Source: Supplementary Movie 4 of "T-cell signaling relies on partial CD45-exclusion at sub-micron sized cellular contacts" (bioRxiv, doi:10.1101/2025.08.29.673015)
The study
The authors add human primary CD8+ T cells to monolayers of U-2 OS osteosarcoma cells and use live imaging to study how the two surfaces meet and how T-cell signaling begins. In these U-2 OS cells, endogenous CD58 (the ligand of the T-cell adhesion protein CD2) was replaced by CD58-HaloTag at normal levels. U-2 OS cells with or without added ICAM-1, a ligand of the integrin LFA-1, are compared.

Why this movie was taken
It is a whole-cell overview of the ICAM-1-expressing condition, with no activating TCR ligand added, used to check widefield imaging for focal-plane artefacts. Cyan: CD58-HaloTag (JF549) on the U-2 OS cells; its local accumulation is the authors' marker of close contact. Magenta: CD45 (SiR-labelled antibody), a T-cell surface marker. Single-objective light-sheet microscopy (eSPIM), 37 °C. Top panel xy, bottom panel xz, both maximum-intensity projections. One image every 10 s; clock 00:00 to 05:00 (min:s). Scale bar 10 µm.

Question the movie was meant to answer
How do the T cells interact with the ICAM-1-expressing monolayer over time, and does the CD58 distribution change where they meet?

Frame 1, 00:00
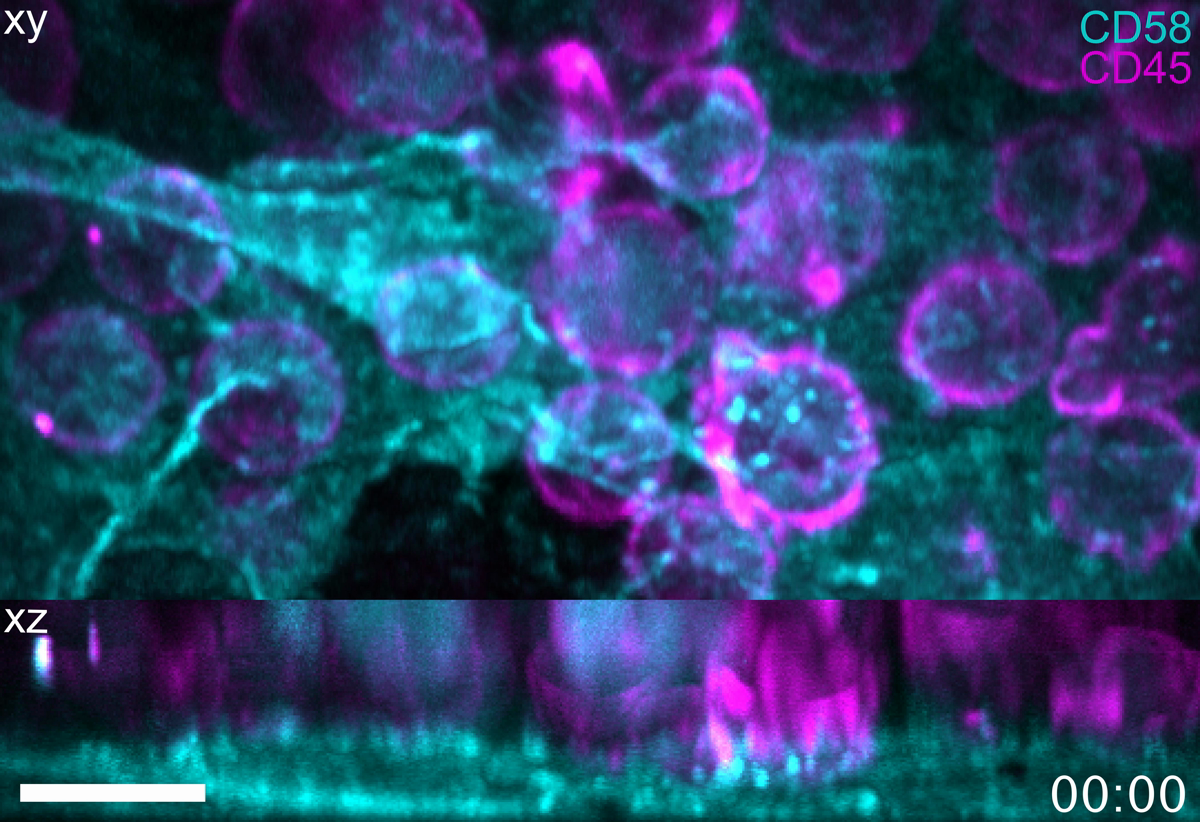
Human CD8+ T cells are settling on a U-2 OS monolayer and testing its surface. CD45 outlines the rounded T cells, each about 8–9 µm across, while CD58 coats the flat U-2 OS cells and their edges and folds; below centre the monolayer has a gap with almost no CD58. A T cell normally probes a target with microvilli and other protrusions that must push through both glycocalyces. Where the membranes come within roughly 15 nm, CD2 can bind CD58 and trap it, so mobile CD58 gathers into spots. In other work, bulky CD45 tends to be excluded from such tight gaps (PMC10036606, PMC11969063). LFA-1 binding to ICAM-1 spans a wider gap, and could help T cells adhere, spread and press protrusions inward. With no activating TCR ligand added, the movie tests what adhesion alone achieves.

The T cells are already at different stages. Most are round over largely diffuse CD58, so they have either made little close contact or not yet come down fully. One strongly CD45-positive cell has an irregular rim and several discrete CD58 clusters within its footprint; in side view, puncta lie at its base, where it meets the monolayer. It has probably formed multiple small close contacts rather than one continuous interface. A cell near the right edge shows fainter puncta. CD58 along U-2 OS edges and ridges probably reflects folded membrane, and the projection overlays it on some T cells, so brightness alone does not prove contact.

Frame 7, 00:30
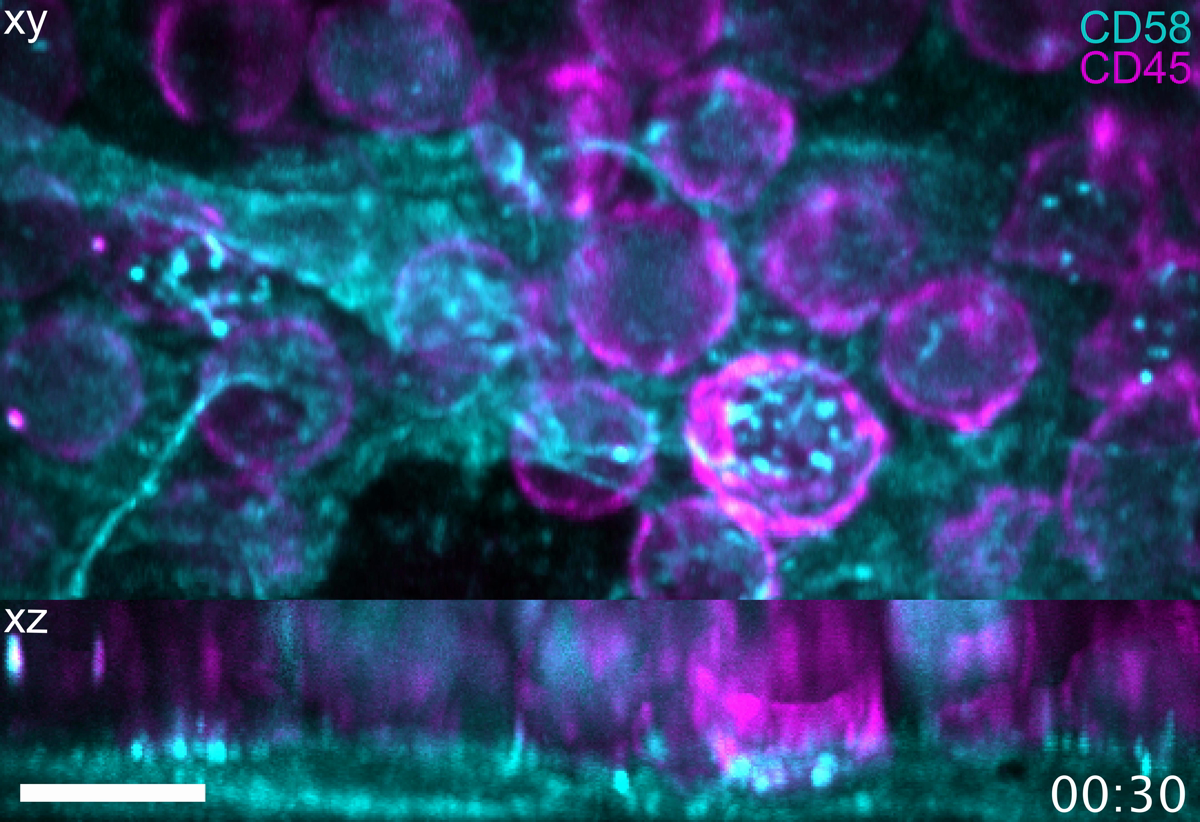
T cells are switching from loose resting to close contact within tens of seconds, each on its own schedule, while others are still landing. A T cell on the left, round over diffuse CD58 at the start, gains one punctum by 10 s, several by 20 s and a dozen or more by 30 s, while its CD45 outline becomes irregular. The side view places these puncta at the monolayer surface. A T cell at upper right loses its roundness by 20 s, then shows a few puncta, so shape change seems to precede clustering there. This speed suits CD58 already in the membrane diffusing in and being trapped by CD2 beneath separate protrusions; membrane wrapped around those tips could add signal.

The strongly CD45-positive cell gains contacts as well as strengthening them: its distinct puncta rise from roughly 15 to 25 and brighten, within a smoother CD45 rim. At lower right, a small CD45 patch widens into a ruffled sheet a few micrometres across, as expected of a T cell just touching down and spreading; a fainter, ragged CD45 patch at lower left probably marks another arrival. Neither has clear puncta yet, and many neighbours remain round with few or none.

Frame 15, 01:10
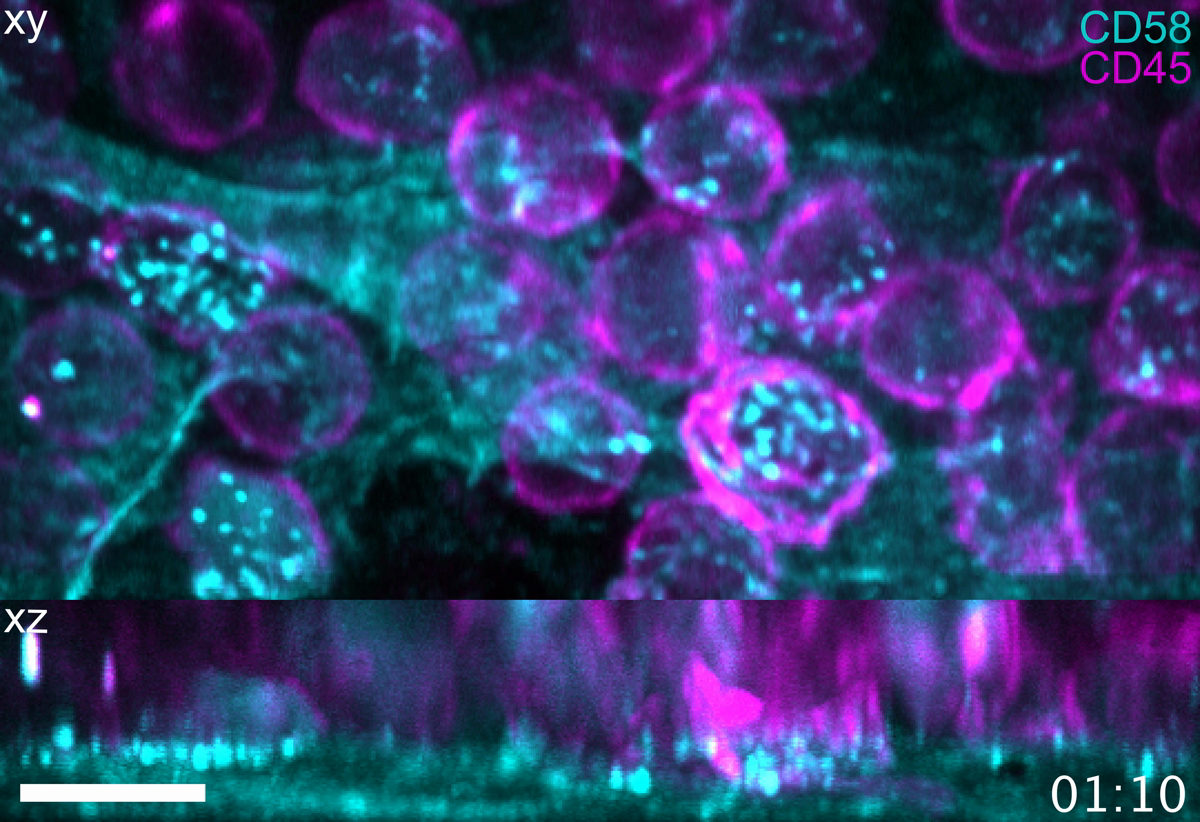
Close contact is spreading through the T-cell population, and cells already engaged are adding contacts instead of merging them. The left T cell now has about twenty CD58 puncta, still separate and lined up at the monolayer surface in side view. At lower left, the newly landed T cell has one clear punctum at 00:40, four or five by 00:50, about ten by 01:00 and up to twenty by 01:10, while its CD45 outline fills out; the edge of the view cuts off its lower side. Puncta also appear under a cell at the far left edge and one above the strongly CD45-positive cell.

This lag, then rapid multiplication, suggests that a first foothold favours more: CD2–CD58 binding and LFA-1–ICAM-1 adhesion probably hold the membranes near enough for neighbouring protrusions to engage. It is not inevitable. One round cell on the left keeps a single brightening focus, and the T cell that landed at lower right spreads a broad CD45 sheet with hardly any puncta, so spreading and clustering can come apart.

The strongly CD45-positive cell packs its puncta more densely, with CD45-rich patches between some of them. That fits local CD45 exclusion, but the projection cannot prove it.

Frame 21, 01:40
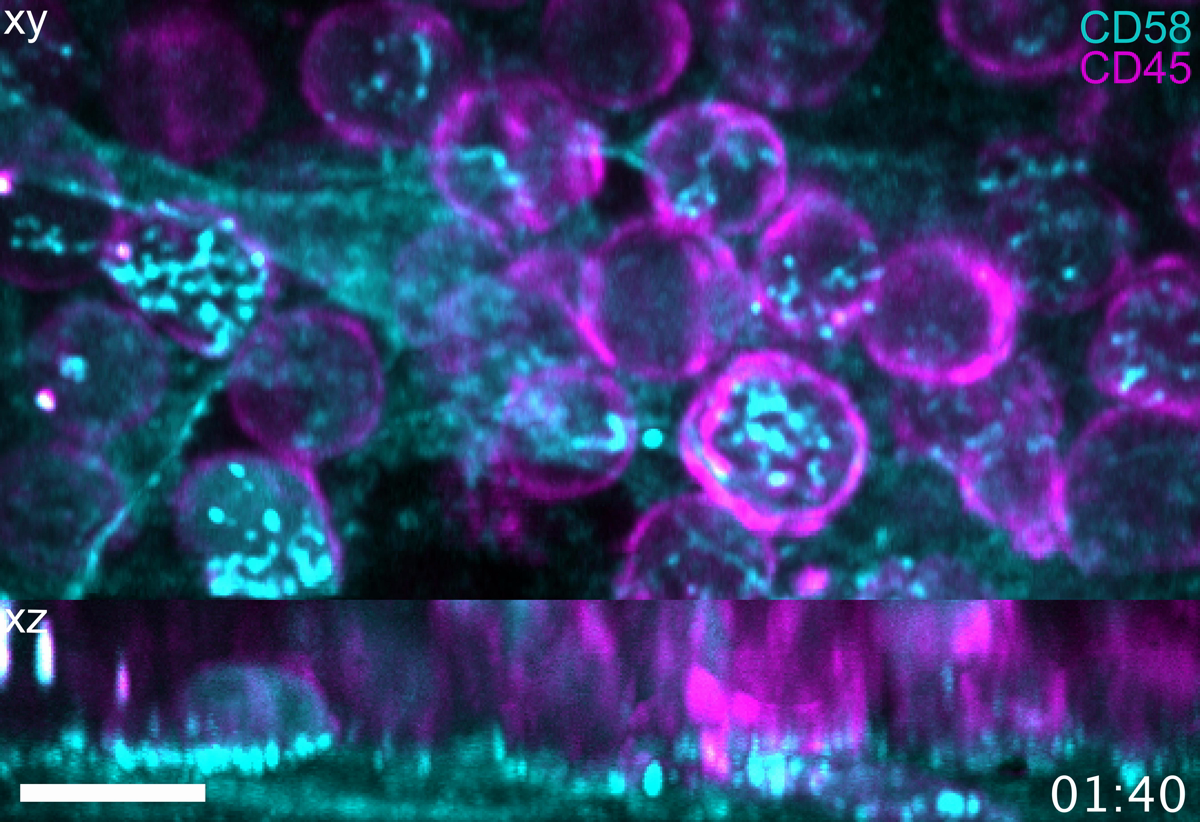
The most engaged T cells are now expanding and joining their close contacts, where the last interval mainly added separate ones. The left T cell's CD58 puncta thicken from 01:20 and by 01:40 form elongated, partly linked patches, making a denser band at the monolayer surface in side view. The lower-left T cell fills the lower part of its visible footprint with large patches, where the view cuts it off, but keeps only a few isolated spots above. CD2–CD58 binding probably zips membrane outward from each foothold until neighbours meet; T-cell actin flow could also sweep them together.

The strongly CD45-positive cell rounds up and loses its pointed rim as its puncta coarsen into clumps, with more of the clustered CD58 now in the inner half of the footprint, suggesting inward consolidation.

Other T cells diverge. The T cell that landed at lower right narrows from a broad sheet to a tapered shape with a CD45-rich end and few puncta, probably polarising to crawl, while the round left cell still has essentially one focus. From 01:20 another T cell enters at the lower edge with its own CD58 puncta, about 2 µm below the main contact level in side view, so it meets the U-2 OS layer lower down than its neighbours.

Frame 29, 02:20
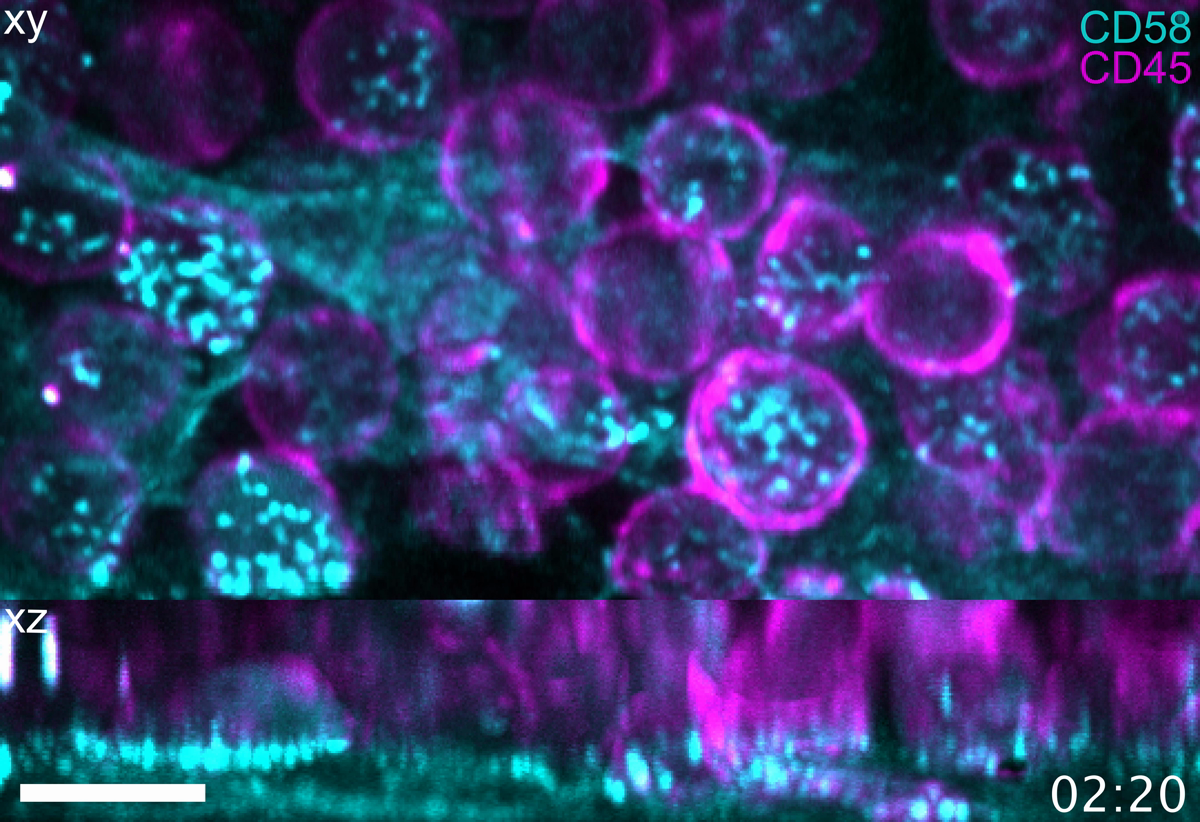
The T cells keep recruiting new close contacts, and the engaged cells maintain arrays of contacts instead of one fused interface. The lower-left T cell still adds CD58: spots multiply and separate in the upper part of its footprint, while the patches lower down stay crowded and partly joined. The strongly CD45-positive cell's clumps break into smaller, more numerous spots by 02:00, then partly relink near the middle by 02:20, so joining there is reversible. The left T cell's clusters also remain distinct. Actin-driven protrusions and trapped glycocalyx or CD45 between them probably keep contacts apart while CD2 holds CD58 within each.

Engagement also reaches cells that were lagging. The T cell at the lower-left edge goes from diffuse CD58 to a scatter of puncta, while the tapered cell gains a central group but keeps its CD45-rich tail, so it has probably slowed to probe. A nearby U-2 OS edge strand shortens as puncta appear beside its lower end, perhaps because T cells tug on it or cover it. Below centre, another T cell spreads a ragged CD45-rich face over the gap in the monolayer, where there is little CD58 to engage. Two strongly outlined round cells still show almost no puncta: shared ICAM-1 does not synchronise them.

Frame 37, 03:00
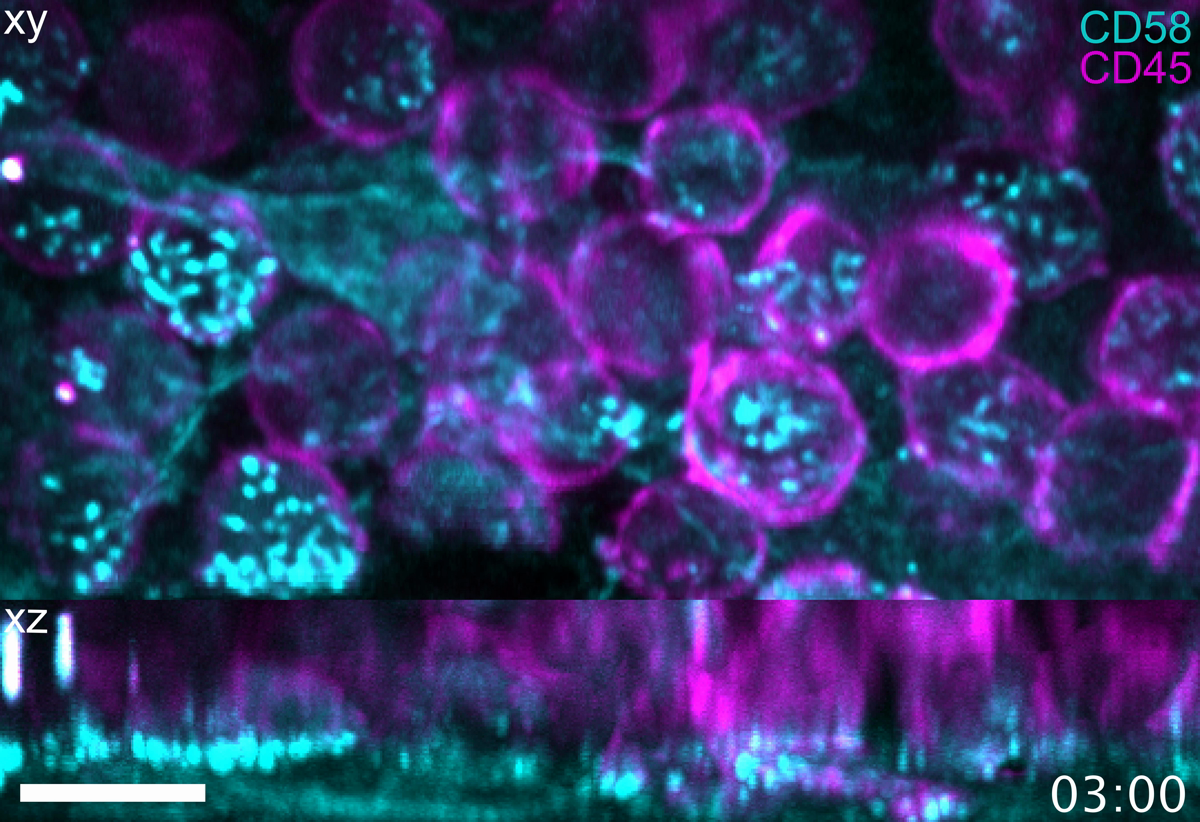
The T cells are now remodelling existing close contacts, with gains and losses side by side. In the strongly CD45-positive cell, scattered CD58 spots gather from 02:30 into a few large central clumps, leaving smaller spots around them; about 60% of its clustered CD58 now lies within the inner half of the radius, against about half before. Its CD45 rim turns angular and, by 03:00, a CD45-rich extension runs along a neighbour. Retrograde actin flow probably carries CD2–CD58 contacts inward while the edge keeps probing. This resembles early synapse centralisation, but without added TCR ligand it need not mean antigen signalling.

The left T cell's puncta lengthen into short, curved bars that remain separate, suggesting neighbouring contacts partly fuse or are drawn along the interface. The upper-right T cell spreads puncta across its footprint, whereas the small round T cell above centre reduces its bright basal cluster to a few smaller spots. CD58 trapping is therefore reversible, as expected for weak, fast CD2 bonds (PMC7295915) when a protrusion withdraws.

Two strongly outlined round cells still lack clear puncta. Forming a first close contact may be a chance event set by each cell's protrusions, as proposed from bilayer work (PMC10036606), or these cells may simply not press on the monolayer.

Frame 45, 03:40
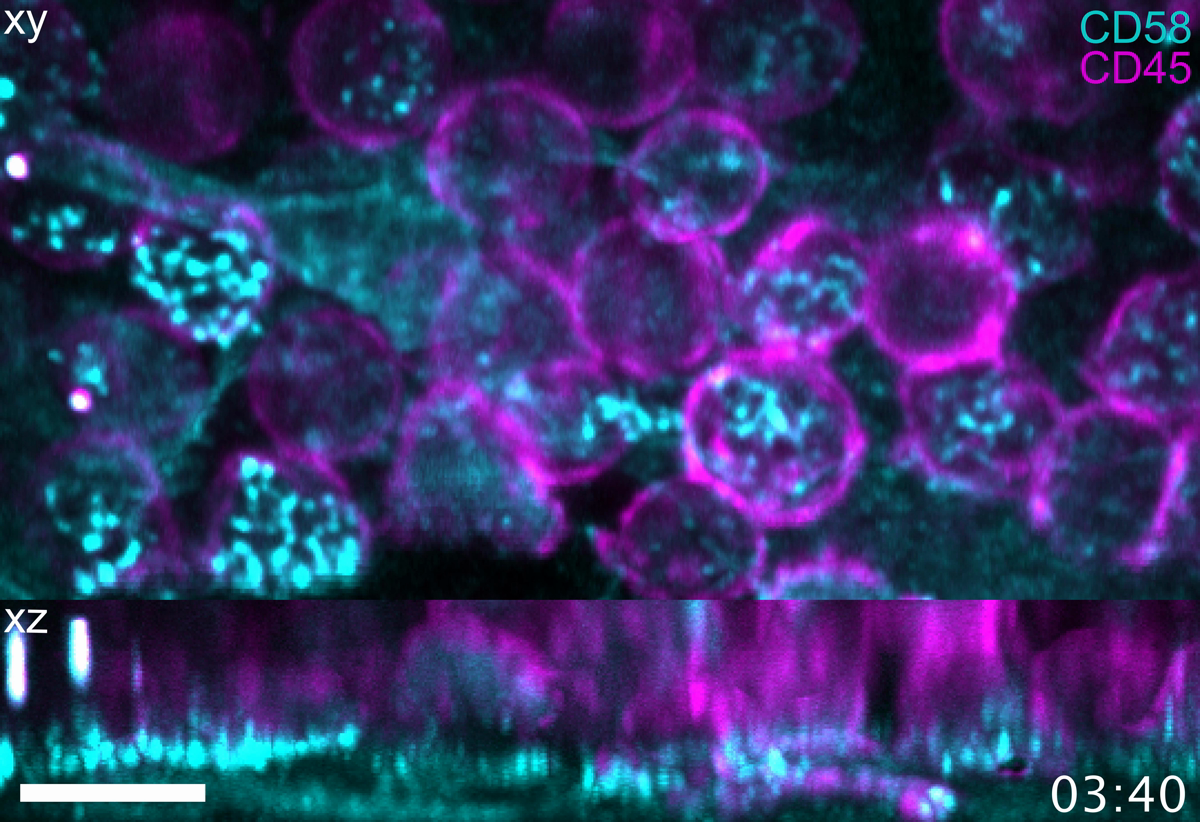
The T cells are still turning over their close contacts, but the central grouping in the strongly CD45-positive cell persists. Its large CD58 clumps divide into a tight cluster of spots by 03:20 and relink by 03:40, while about 60–65% of the clustered CD58 stays within the inner half of the radius. Its CD45-rich extension along the neighbour is withdrawn by 03:20 and the rim rounds up. Contacts probably exchange CD58 and fuse or split locally while something, perhaps actin flow, keeps them gathered.

The upper-right T cell's scattered puncta thin out modestly while a few along its far side brighten, so weaker contacts have probably let go as others took up CD58. The formerly tapered cell loses its taper and draws its bars into a central group, and the lower-left cell links puncta into short chains.

Below centre, the T cell lying mostly over the gap in the monolayer gains a clearer CD45 edge and becomes wedge-shaped. Its diffuse CD58-channel signal lies above the monolayer surface in side view, and it has no strong puncta. With little target membrane beneath it, that absence says little about whether shape change leads to contact; it fits the need for CD58 on the facing cell.

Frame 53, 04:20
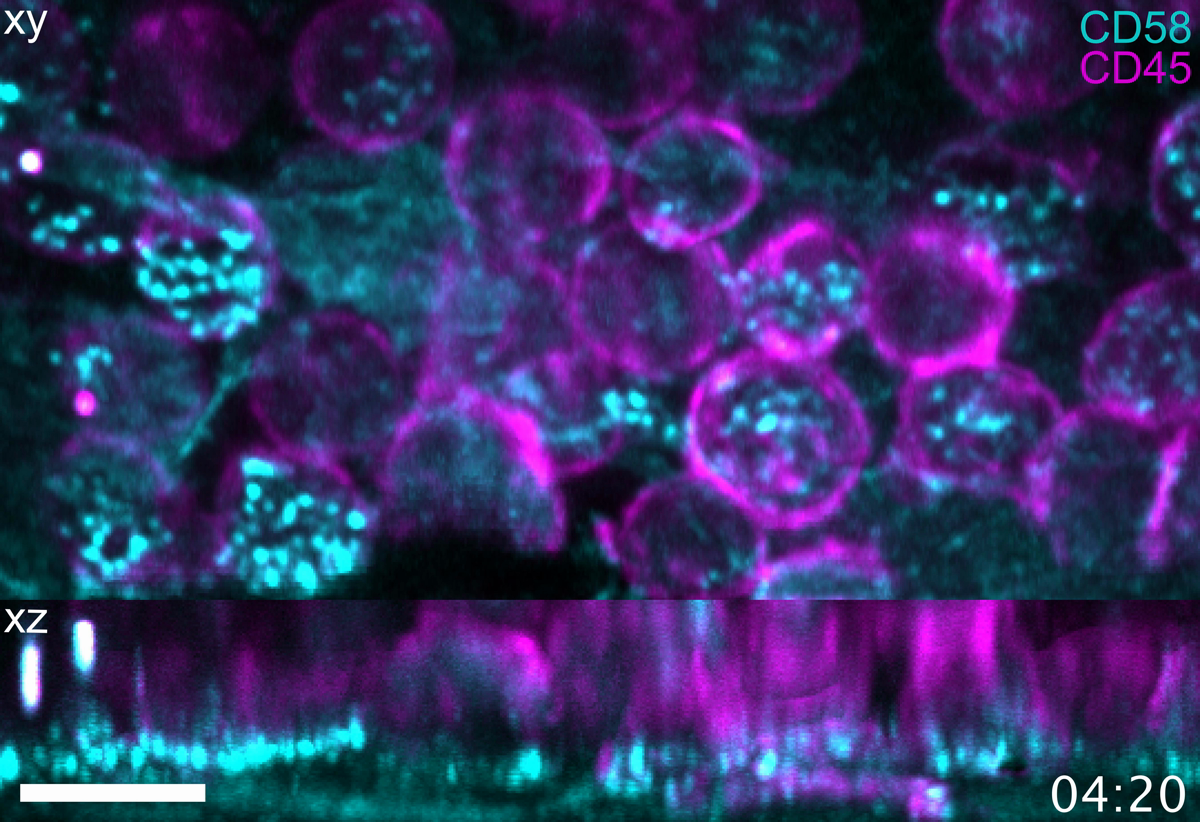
The engaged T cells are redistributing close contacts within their footprints rather than gaining more overall. In the strongly CD45-positive cell, the central CD58 clump breaks into smaller spots from 04:00, and by 04:20 about 70% of the clustered CD58 lies in the upper half of the footprint, where it was evenly split at 03:00. CD45-rich patches lie across the lower half. The spots look dimmer, but U-2 OS CD58 has faded to roughly half across the whole field by now, probably mostly by bleaching. Any real loss in this cell is therefore modest; the clearer change is that contacts become sparse on one side of the interface, probably as protrusions there withdraw. The CD45 rim stays round and in place.

Its upper neighbour's CD58 chains split into round puncta, some at its left margin by 04:10, and the formerly tapered cell's bars also break into shorter pieces. The lower-left-edge cell instead arranges CD58 into a small ring around a clear centre, while the upper-right cell lines up puncta along one side, suggesting actin organises where contacts survive.

The wedge-shaped cell rounds into a dome with a CD45-rich flank. It still lacks bright puncta, as expected for a T cell mostly over the gap.

